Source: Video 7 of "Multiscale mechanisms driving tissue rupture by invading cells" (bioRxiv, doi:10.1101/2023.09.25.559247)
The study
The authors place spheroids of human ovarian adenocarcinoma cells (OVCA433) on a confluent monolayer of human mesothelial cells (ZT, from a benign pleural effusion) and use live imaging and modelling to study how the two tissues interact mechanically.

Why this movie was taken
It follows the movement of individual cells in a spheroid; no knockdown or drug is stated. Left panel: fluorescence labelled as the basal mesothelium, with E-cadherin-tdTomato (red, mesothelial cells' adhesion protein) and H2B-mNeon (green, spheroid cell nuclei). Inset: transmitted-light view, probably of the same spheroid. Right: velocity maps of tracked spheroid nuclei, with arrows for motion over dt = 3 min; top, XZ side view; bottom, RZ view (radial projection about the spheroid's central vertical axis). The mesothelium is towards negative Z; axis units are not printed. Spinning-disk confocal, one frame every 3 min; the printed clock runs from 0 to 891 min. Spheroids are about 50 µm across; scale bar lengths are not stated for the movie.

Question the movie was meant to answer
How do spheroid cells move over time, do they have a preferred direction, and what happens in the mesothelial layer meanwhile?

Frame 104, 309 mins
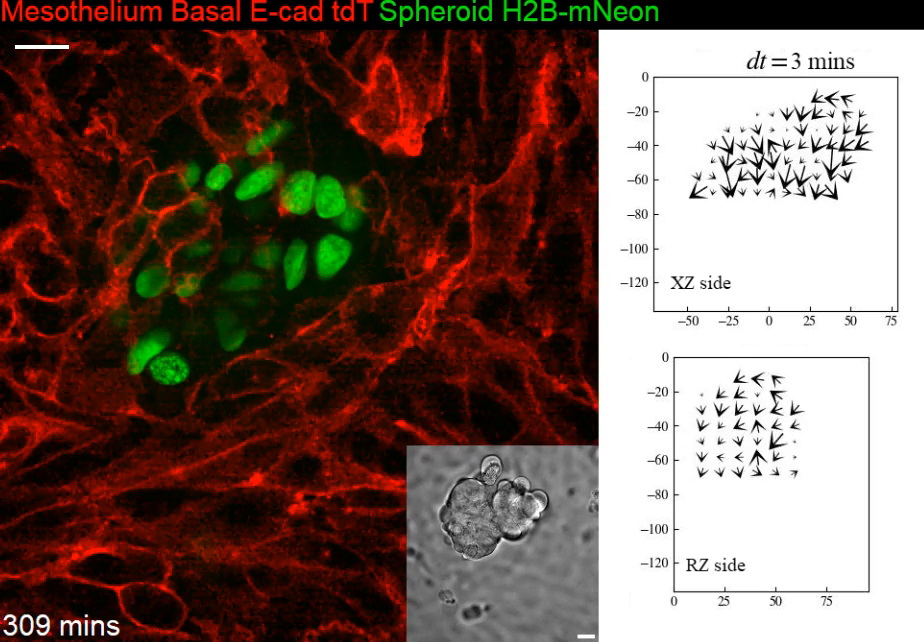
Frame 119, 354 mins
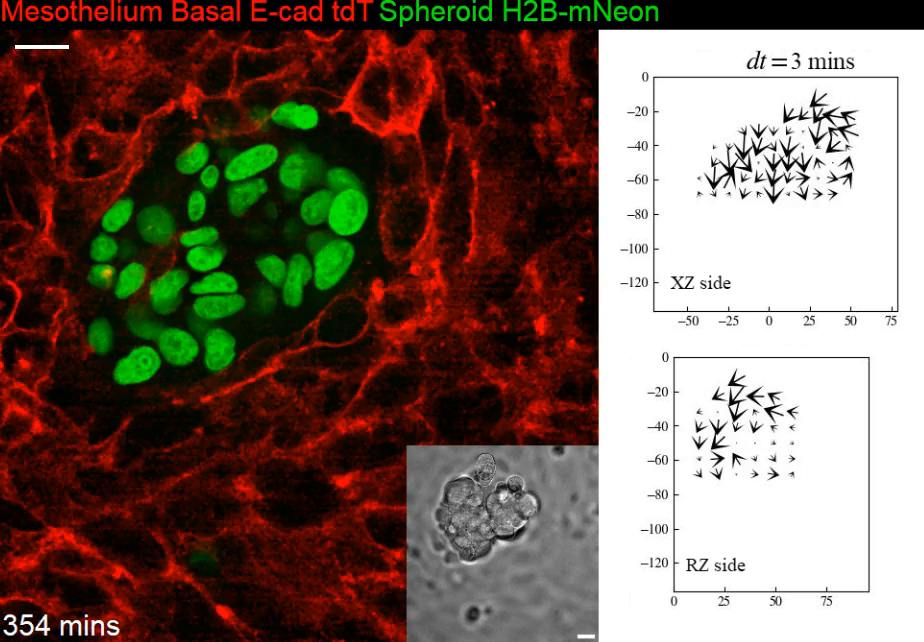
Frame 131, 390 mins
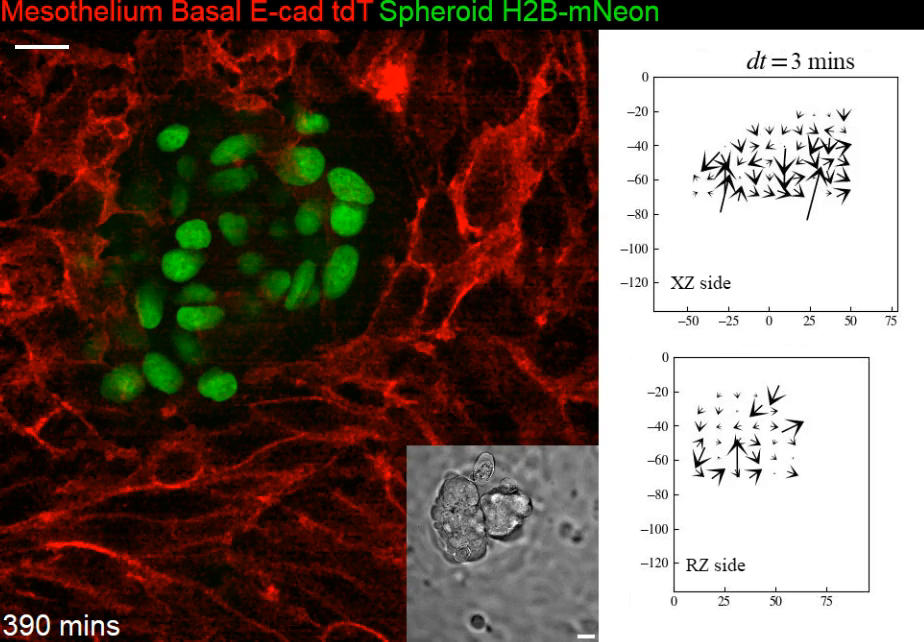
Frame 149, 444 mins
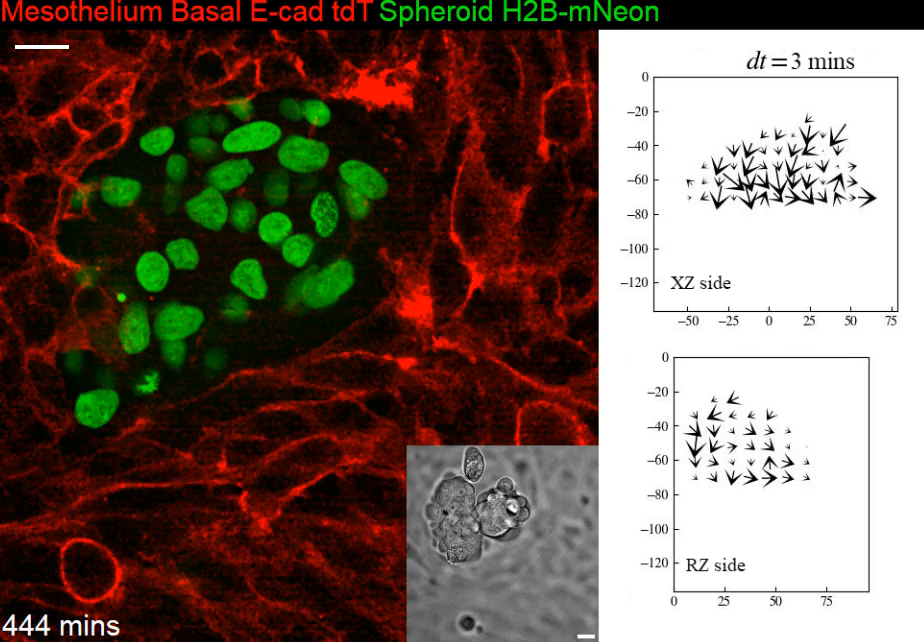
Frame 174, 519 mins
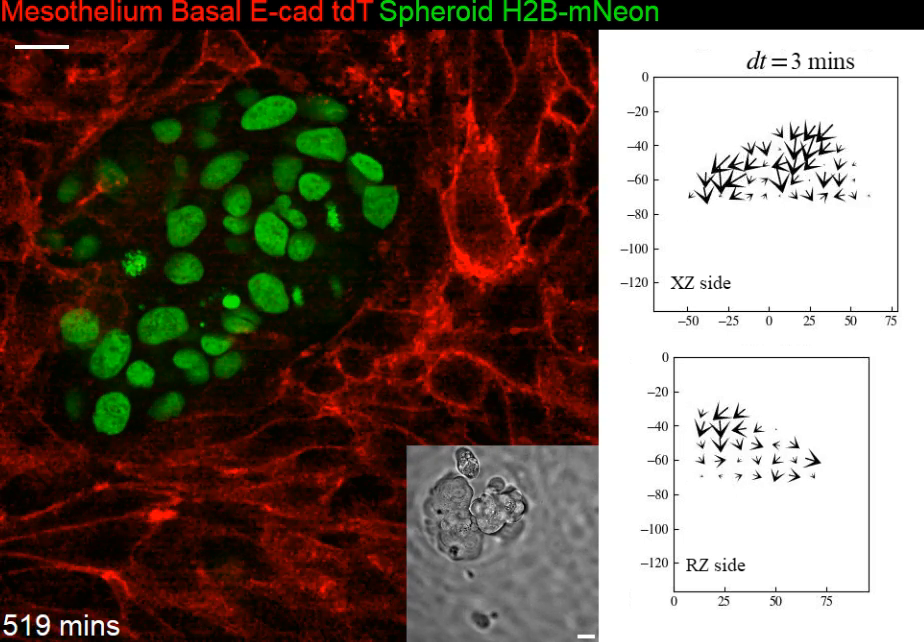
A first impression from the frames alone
Part of the inward flow may be a one-sided slide of a tilted spheroid, not symmetric convergence. Seen: from about 309 to 585 min the XZ profile is a wedge, taller at positive X, and its upper arrows often point down and toward negative X together (for example 405, 432, 519, 534, 585 min). The RZ map shows the same times as inward and down. Only around 636-660 min does XZ look more symmetric, with outward motion on both sides at the base. Inference: averaging around a vertical axis turns a sideways slide of off-axis cells into apparent inward flow, so collapse may have two phases: a slanted avalanche from the high lobe, then a more symmetric spreading dome. This changes the mechanical picture from radial fountain to toppling or lobe drainage.

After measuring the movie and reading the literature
Lopsided spheroid sinks partly sideways as it spreads
In one two-lobed clump of ovarian cancer cells, the taller side sinks and its upper cells drift mostly one way, so a circular average that shows inward flow mixes sideways motion with real convergence; how much of each is not settled.

The test that would decide this, sector-resolved 3D nuclear tracks with known drift correction, could not be run. What follows concerns one spheroid in one movie.

The spheroid is not a ball. The transmitted inset shows two lobes, the right staying rounded longer, and the XZ maps peak on that side, 10-25 units to +X of the base centre. I recovered the arrows by template fitting; synthetic maps were returned with correlations of 0.99-1.00.

The reported pattern is largely there. Between 309 and 585 min upper cells move on average both down and towards -X in 78 of 93 frames, and more to -X than the base in 93 of 93. But the left upper side itself moves left in only 57 of 93, and one of the five named times (405 min) is convergent. Successive frames are correlated, so these counts overstate independence. RZ is inward in 5 of 6 windows. The lean was already present at 210-306 min.

The interpretation holds in part. At 309-354 min, when radial inflow is strongest, the two sides converge, and uniform slide explains 0.04 of 0.22 of the axial inward motion. In the other five windows slide explains about half or more. The last of these, 537-582 min, is suspect: the whole map moves left, the upper excess is only -0.17, and raw images show a slight rightward shift of basal nuclei.

The inset is mixed evidence. Tracking moves the right lobe 25 px and the left 11 px leftward by 501 min, against the background's direction. Yet after mean translation is removed, motion in eight sectors is near zero. That gives no support for all-round inflow, but also none for an internal slide, and that measurement had no inward-flow positive control. The lobe then stops while the XZ slide continues. Map and image frames disagree, so an undocumented drift or centroid correction is likely.

Two clean phases are not seen: the base diverges in 5 of 6 windows, and at 609-633 min the top swings to +X. Nor is it a rigid topple: vx changes with height, but vz changes little across X in half the windows. Lobe drainage, fusion and direction in Y are untested.

The Fig. 4c legend states that RZ assumes rotational symmetry; passages read do not discuss the asymmetry, and Supplementary Figs 1-3 were not opened. Inward flow above an outward base is known in confined aggregates (PMC11285874). What remains is a caution about radial averages of lobed spheroids; no other opened movie can test it.

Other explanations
1. Convergence with a spreading base. For: 309-354 min (left +0.20, right -0.27; non-slide part 0.18 of 0.22) and 405 min. Against: both sides clearly negative in 3 of 6 windows; no all-round inflow in inset PIV, which had no positive control for it. Main account of the whole interval: 0.2; likely real in the first window.
2. Whole-body translation or a shifted reference frame. For: sector PIV vanishes after mean subtraction; 537-582 min map moves as a whole; map and image drift disagree. Against: upper-minus-base vx negative in 93 of 93 frames; the two lobes are tracked at different speeds. Main account: 0.25, and most likely for 537-582 min.
3. Fusion (rounding-up) of the two lobes. For: tracked lobes close by 13 inset px by frame 168. Against: PIV shows less closing. Overlaps with the claim and cannot be separated here; 0.35 as the driver if the slide is real.
4. Rigid toppling. For: left side falls faster at 330-366 min (vz -0.94 against -0.47); rotation towards -X 0.15-0.31 in all 6 windows. Against: rigid rotation needs dvz/dx = -dvx/dz, but dvz/dx is near zero in 3 of 6 windows and at most half in the others; strong vertical compression later. 0.1.
5. Arrow-reading or smoothing artefact. Against: synthetic validation. 0.05. Significance from correlated frames is nevertheless overstated.

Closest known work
Nearest: PMC11285874 (opened, passages): adherent aggregates with outward motion at the surface and inward 'retrograde' flow above it. Same: outward base with inward bulk. Differs: adhesive micropatterns, cyclic flow, axisymmetric model, though the authors note that the real flow has asymmetric contributions. Left as new: only an example in which a lobed spheroid's radial average mixes one-sided motion with convergence.
PMC7387529 (opened, passages): fusion of paired spheroids against a liquid-drop model. Same: two cell masses joining. Differs: no spreading-substrate flow map in the passages read.
PMC12442610 (opened, passages): nuclear motion in wetting breast spheroids, outward first, then random or inward. Differs: no one-sided slide found in the passages.
PMC8337086 (not opened; search abstract only): mesothelial alignment defects affect clearance; a possible directional cue, not tested here.

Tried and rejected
A clean two-phase sequence: rejected, because the base diverges in 5 of 6 windows of the slide, the first window converges, the lean predates 309 min, and the shear reverses at 609-633. Rigid toppling as the main mode: not supported by the affine fit. Absolute speeds: not recoverable. Debris as drift reference: dropped (moves in Y, track ends at frame 152). Sector PIV of basal nuclei is outward all round in each window and does not test upper flow. A first exhaustive lattice search was too slow and replaced by lattice tracking.

